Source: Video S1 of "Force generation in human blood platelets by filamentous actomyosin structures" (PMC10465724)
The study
The authors place purified human platelets from healthy donors on a soft, elastic polyacrylamide gel (34 kPa) coated with fibrinogen and activate them with thrombin. They film actin and, in parallel, fluorescent beads in the gel, whose displacement is used to calculate the forces a platelet exerts.

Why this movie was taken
It is the typical example of the actin channel for one thrombin-activated platelet; the thrombin dose for this cell is not stated. Red is SiR-actin, a live dye that labels actin filaments. The dye binds more slowly than actin polymerises, and contrast was adjusted separately for each frame, so brightness should not be compared between frames. It is a single-panel epifluorescence view taken through the gel, at 37°C, which limits sharpness. Beads are not shown. One frame every 7.5 s; the printed clock (min:s) runs from 00:00 to 42:37. Whether 00:00 is the moment of thrombin addition is not stated. Scale bar 5 µm.

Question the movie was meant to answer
Do the actin distribution and the area it covers change over time in an activated platelet on the gel, and if so how?

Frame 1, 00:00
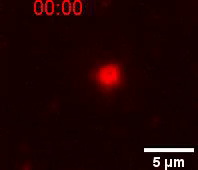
A platelet is a cell fragment without a nucleus, 2–3 µm across at rest, built to plug wounds and then tighten the clot. Thrombin cleaves PAR receptors on its surface, and the resulting calcium and Rho-family signals drive actin assembly, myosin II activation and the switch of integrin αIIbβ3 to its high-affinity state. That integrin grips fibrinogen, here bound to the gel, and links it through talin and other adaptors to the actin filaments. In other work, Arp2/3- and formin-driven polymerisation pushes out filopodia and lamellipodia, while myosin pulls the network inward and loads the adhesions. The 34 kPa gel yields to that pull, so bead displacement reports force; this movie asks how the actin that transmits it is arranged and how much area it covers over time.

At the start, the platelet holds its labelled actin in one compact, roughly round mass about 2 µm wide, with a faint blurred skirt and no resolved protrusions or fibres. That fits a cell that has just touched down and barely spread. The skirt may be a thin first margin or out-of-focus light from a still-rounded body, and because SiR-actin binds slowly, sparse new filaments at the edge could be present but unlabelled.

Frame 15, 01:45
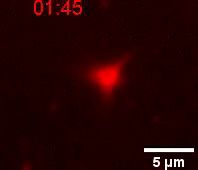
The platelet has begun to spread by pushing out a few discrete actin-rich protrusions rather than an even, all-round sheet. A thin, straight filopodium about 2 µm long is faintly visible by 00:37; afterwards it lengthens little, but its base broadens and stands out more. Its actin bundle was probably built fast, perhaps by formins, then reinforced, although slow SiR-actin binding could also make existing filaments appear late.

Two broader, tapering extensions grow more gradually on the other sides, where the faint skirt was already strongest at 00:00; that favours the skirt being partly an early margin there. By 01:45 the round actin mass has become a three-pointed star with straight to slightly concave edges. Such edges suggest a cortex under tension between three points, probably integrin–fibrinogen adhesions at the protrusions, though neither adhesion nor force is visible here. Most labelled actin stays central, so the covered area has grown only modestly.

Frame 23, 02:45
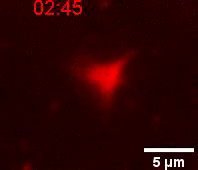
The platelet keeps spreading unevenly. Its two broad extensions advance while the filopodium tip nearly holds its position, so growth now comes mainly from sheet-like protrusion. The extension roughly opposite the filopodium changes most: it widens into a faint fan reaching about 1 µm further out, clearest at 02:45. A broad, dim margin like this suits a thin lamellipodium, probably built by Arp2/3-branched actin, in contrast to the filopodium's narrow bundle. Frame-by-frame contrast scaling and slow SiR-actin binding could exaggerate its late appearance.

The dense central actin also changes shape, stretching into the bases of all three arms, which is harder to put down to contrast alone. The edge between filopodium and fan curves inward more clearly, supporting the earlier idea of a tensed cortex held at anchored tips. Slower protrusion between the arms would leave the same curve, however. Actin covers more area, but the cell remains a three-pointed star, with no separate fibres or ring resolved.

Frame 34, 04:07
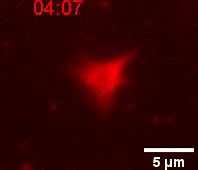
The platelet now spreads mainly by filling in the outline it has already staked out, and its covered area grows by about a quarter. The tips of the filopodium and the fan advance by only 0.1–0.3 µm, while the third arm still lengthens by 0.3–0.5 µm, its base broadens and dense actin spreads into the fan. Branched filaments are probably being added behind the leading margins, turning thin lamellipodium into a thicker network, although continued SiR-actin binding to existing filaments would look similar.

Actin within the body also becomes less even. By 04:07 the strongest signal forms a band from the filopodium base along the neighbouring edge, with a somewhat weaker plateau toward the fan. Because this contrast lies within a single frame, rescaling alone is unlikely to create it. The band could be filaments gathering along a loaded edge, or simply a thicker part of the cell; no individual bundle is resolved.

A short nub on that same edge, barely visible at 02:45, stands out from 03:00 and persists without lengthening, perhaps a stalled small protrusion. The concave edge between filopodium and fan also persists.

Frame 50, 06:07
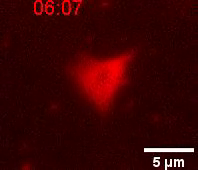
The platelet keeps filling in its star-shaped outline, and its actin starts to move from a central mass toward a peripheral arrangement. A shallow central dip in SiR-actin, hinted at by 04:30 and clearer from 05:07, persists to 06:07, with stronger signal around it and the strongest at the filopodium base. The dip probably reflects filaments building up around a core occupied by granules and other organelles, as in other spread platelets. Flattening of the centre could contribute, and the surround is too uneven and blurred to call a ring.

Dense actin also advances into the third arm and the sector between it and the fan, turning that edge from slightly concave to straight or gently bulging by 06:07. Branched network is probably filling between the arms, although late dye binding could add to the effect. The three tips barely move and the filopodium–fan edge stays concave, so any inward tension or lag in protrusion there is local. The small nub persists but stands out less as actin thickens beside it.

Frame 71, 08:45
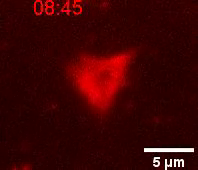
The platelet now reorganises actin inside a footprint that is still growing slightly, moving further from a central mass toward a peripheral frame. The covered area gains roughly a tenth to a fifth, mostly along the fan–third arm edge and through the third arm, whose tip advances by about 0.4 µm, while the other two tips move by 0.2 µm or less. The central dip, still shallow at 06:07, becomes a distinct actin-poor spot about 1 µm wide by 08:45, lying closer to the filopodium than to the fan. Because it deepens relative to its immediate surroundings, rescaling alone is an unlikely cause. Organelles probably exclude filaments from the core while the network around them thickens (in other work, organelles gather centrally in spread platelets; PMC8131365), though local disassembly or flattening could contribute.

The strongest SiR-actin signal, at the filopodium base at 06:07, is joined from about 07:30 by a broad band along the fan–third arm edge, which is at least as strong by 08:45. The sector that filled in earlier is thus probably being consolidated, by new filaments or by myosin compacting existing ones; late dye binding remains possible. Actin also strengthens in the fan, and the filopodium–fan edge becomes slightly less concave. The frame around the dip is uneven, with no individual bundles resolved.

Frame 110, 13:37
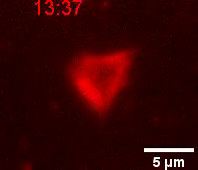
The platelet turns its actin into a nearly continuous triangular frame around an actin-poor core, still without visibly extending its three tips. The core roughly doubles in area, from about 1 to 2 µm², and takes on the cell's triangular outline, while SiR-actin becomes concentrated along all three sides. This weakens the idea that the dip is only a small organelle-filled spot: filaments are probably also being cleared from the interior or drawn outward. In other human platelets spreading on fibrinogen, filaments move outward from the actin-rich centre and bundle, leaving strong bundles around a central void (PMC5882949); that took 3–5 minutes, so this cell is slower. Late dye binding alone would not readily produce the loss relative to the frame.

The fan–third arm band condenses steadily from 08:45 and is already a dense bar hugging the edge by about 11:00–12:00, after which it stays the strongest signal and narrows little. Myosin probably gathers and aligns filaments into a contractile bundle between anchored corners, although local assembly could contribute and single bundles remain unresolved. The filopodium–fan edge gains its own band, which sharpens later, mainly between 11:00 and 13:00, and straightens further as the fan's flank fills in. The small nub fades into the opposite edge by 13:37.

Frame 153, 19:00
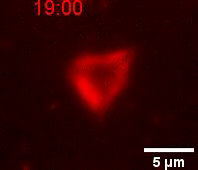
The platelet nearly holds its footprint and keeps sharpening its actin into a hollow triangular frame, so this is mainly internal remodelling, slower than the earlier spreading. The actin-poor core broadens toward the fan, from about 2 to nearly 3 µm², and is well set off by about 16:15, while the band along the filopodium–fan edge narrows. All three bands also shift outward by 0.1–0.2 µm and carry the cell's sides with them by about 0.1 µm. That suits filaments being drawn into the edges or replaced there as the interior is disassembled, although flattening of the centre could also lower its signal.

The fan–third arm bar remains the strongest signal throughout. This persistence suits a stable actomyosin bundle anchored at its ends, with filaments possibly still turning over within it. SiR-actin at the fan's shoulder gains on the bar, and by 19:00 a slight weakening separates the two. The filopodium–third arm band becomes weaker relative to the bar, and its edge shifts from nearly straight to gently convex where the nub merged, perhaps from local network filling or lower tension there. The frame is therefore unequal, but without the beads, actin density cannot be read as force. Slight apparent shortening at the corner tips is too faint to call retraction.

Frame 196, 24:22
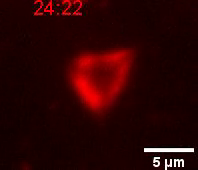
The platelet keeps its three-cornered footprint and drains its interior of filaments further, so the frame becomes narrower and more clearly separated from the core. The filopodium–third arm side changes most: its broad, diffuse band tightens into a slender rim by 23:30, and the actin-poor core widens toward it. Myosin probably compacts filaments against this edge while the network behind is disassembled or drawn outward; slightly sharper focus late in the interval could exaggerate the narrowing.

The frame also becomes more segmented. A separate SiR-actin concentration emerges at the fan's shoulder from about 21:45 and persists, set off by weaker stretches from the filopodium–fan band and from the bar. It may mark filaments gathered at an adhesion or a junction between bundles, though adhesions are not labelled. The fan–third arm bar remains strongest and hardly moves, further support for a stable, anchored bundle. The corners show no clear retraction, so the slight tip shortening suspected earlier has not developed.

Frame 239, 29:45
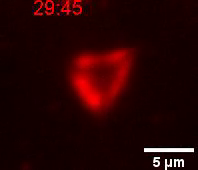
The platelet keeps its actin frame almost unchanged over these five minutes, apart from a modest sharpening of its segments, so remodelling has slowed towards a steady arrangement. The tips of the filopodium and fan hold their positions, the actin-poor core barely grows, and the fan–third arm bar stays put as the strongest signal.

The clearest change is at the fan's shoulder, where the SiR-actin concentration becomes more compact and the weaker gap separating it from the bar grows more distinct from about 27:00. Filaments are probably being gathered into these two structures and lost between them, which suits separate bundles or adhesion-linked clusters better than one continuous ring. Small focus changes could sharpen the gap, though it persists through the later frames.

The stable outline suggests that adhesions still hold the corners against any inward pull. It does not mean the actin is static: filaments could be turning over, or myosin pulling steadily, without changing the frame's shape.

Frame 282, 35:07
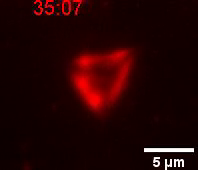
The platelet keeps its footprint while its actin frame reads more clearly as separate straight segments, although part of this sharpening is probably optical. Between about 32:15 and 33:00 the bands on all three sides narrow together and then hold. Faint specks outside the cell sharpen too, so a focus step explains this better than three bundles contracting within one minute.

A slower change starts before that step and is more likely biological. From about 30:30 the SiR-actin of the fan–third arm bar gathers into two foci near its ends, with a slightly weaker stretch between. A weaker gap also opens near the filopodium corner, between the filopodium–third arm and filopodium–fan bands. This further supports separate bundles meeting near anchored corners over a continuous ring. In other spread platelets, strong actin bundles end at vinculin-containing adhesions (PMC5882949), so filaments may be concentrating where the bundles attach, although no adhesion marker is present to test this here.

The filopodium–third arm band also loses the gentle bulge of its inner part, perhaps as myosin straightens it. The actin-poor core widens little, and its darkest part stays where it has been, nearer the filopodium–fan edge. The corners show no convincing retraction.

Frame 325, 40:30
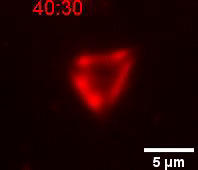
The platelet has settled into a near-steady state, keeping its three-cornered footprint and hollow actin frame with only slight further refinement. The filopodium–third arm band becomes a little narrower and more clearly set off from the core. This continues the earlier trend and suits slow compaction of filaments by myosin or loss of loose network beside the bundle, though a small focus shift could do the same.

The other segments hold their places. The fan–third arm bar keeps its two foci, and the filopodium–fan side remains densest near its ends, with a weaker middle. Such persistence over five minutes makes these foci more likely to be lasting sites, perhaps where bundles attach to integrin adhesions, than passing clusters. The corners neither advance nor retract, so adhesion still appears to resist any inward pull. Whether the platelet is still pulling steadily or has relaxed cannot be told from actin alone.

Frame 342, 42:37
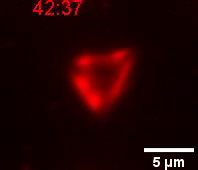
The platelet did not visibly change over these last two minutes: its corners, its separate actin segments and the actin-poor core all hold their places, and small differences in the foci are no larger than the frame-to-frame flicker. The SiR-actin foci at the fan's shoulder, near the filopodium corner and within the bar persist, which fits long-lived attachment sites, although filaments may still turn over within them. Such persistence argues against the actin nodules of early platelet spreading, which live for a median of about 22 seconds in mouse platelets (PMC4458878).

Across the movie, the platelet expands its actin-covered area about fourfold, mostly in the first eight to ten minutes, by protruding and then filling in between three arms. Its footprint then creeps outward only slightly along the sides while its actin moves from a central mass to a hollow, segmented triangular frame. Spreading and reorganisation overlap: the core begins to open at about 04:30–05:00, when roughly a third of the area gain is still to come, and the frame then develops long after spreading has nearly stopped. Myosin-driven bundling between anchored corners probably builds the frame, with interior disassembly contributing, but only the bead data could show when force rises or whether it is sustained.

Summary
Thrombin signalling makes a platelet assemble actin, activate myosin and grip fibrinogen through αIIbβ3, so that internal pulling can reach the substrate. At 00:00 this platelet holds its labelled actin in a compact mass about 2 µm wide. By 01:45 it has extended a filopodium and two broader arms, and by 04:07 the three tips are within about 0.6 µm of their final positions. Between about 04:00 and 10:00 the third arm lengthens a little more and the spaces between the arms fill in, probably with branched actin, while an actin-poor core opens from about 05:00. The fan–third arm edge condenses into a dense bar by about 12:00, and by 13:37 the platelet has a nearly continuous triangular frame. The core then clears further and the frame narrows into separate segments until about 33:00, the last sharpening being partly a focus change; little changes afterwards, to 42:37. Myosin probably compacts filaments between anchored corners while loose interior network is lost, but this movie shows neither myosin, adhesions nor force. A companion traction movie of the same platelet, ending at 32:22, shows inward pull under the three arms from about 01:00. The pull rises until about 20 minutes and is then sustained, so force builds while the platelet spreads and its frame forms.

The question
Yes, for this platelet both change. The movie answers clearly for distribution: actin goes from a central mass (00:00) through a filled star (04:07) to a hollow triangle (13:37), then a segmented frame (29:45, 42:37). These contrasts lie within single frames, so per-frame rescaling cannot readily explain them. Area is answered partly. Drawn at a fixed fraction of each frame's peak, the actin-covered outline expands about fourfold, from roughly 9 to 35 µm², with over 90% of the gain by 08:45. After 13:37 the sides creep outward by only 0.1–0.2 µm, until about 22:00. The outline drawn on the traction movie also grows about fourfold, from about 10 to 42 µm², but keeps rising slowly to about 28:00, so the late kinetics depend on where the blurred edge is placed. Changing contrast and slow dye binding could also hide slight shrinkage at the tips. One cell cannot show how typical this is, although triangular actin bundles around a central void are known from other platelets on fibrinogen (PMC5882949).

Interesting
1. The three early arms become the corners of the final frame, and the companion traction movie places its three force hotspots there. Early adhesions may fix the later bundle geometry. The correspondence is clear, the cause a guess. Test: image labelled talin or vinculin with actin, or confine fibrinogen to micropatterned spots.

2. The strongest bar forms along the fan–third arm edge, which filled in late, rather than at the filopodium side where actin was densest early. In the traction movie, the fan and third-arm corners, which this bar spans, pull hardest and the filopodium corner least. Local network filling may supply filaments that myosin then bundles, or stronger adhesion at these two corners may favour the bundle. The shift is clear, the mechanism uncertain, and cell thickness may contribute. Test: image myosin light chain and height, and add a photostable myosin inhibitor or an Arp2/3 inhibitor before or after filling.

3. Actin foci at the fan's shoulder, near the filopodium corner and in the bar persist for many minutes, too long for typical actin nodules (PMC4458878). They may be bundle attachment sites. The filopodium-corner focus lies close to a traction hotspot, but the others lie 1–2 µm inside theirs, so I am fairly sure they are stable and much less sure of their identity. Test: label adhesions, and measure turnover by FRAP with a covalent actin label.

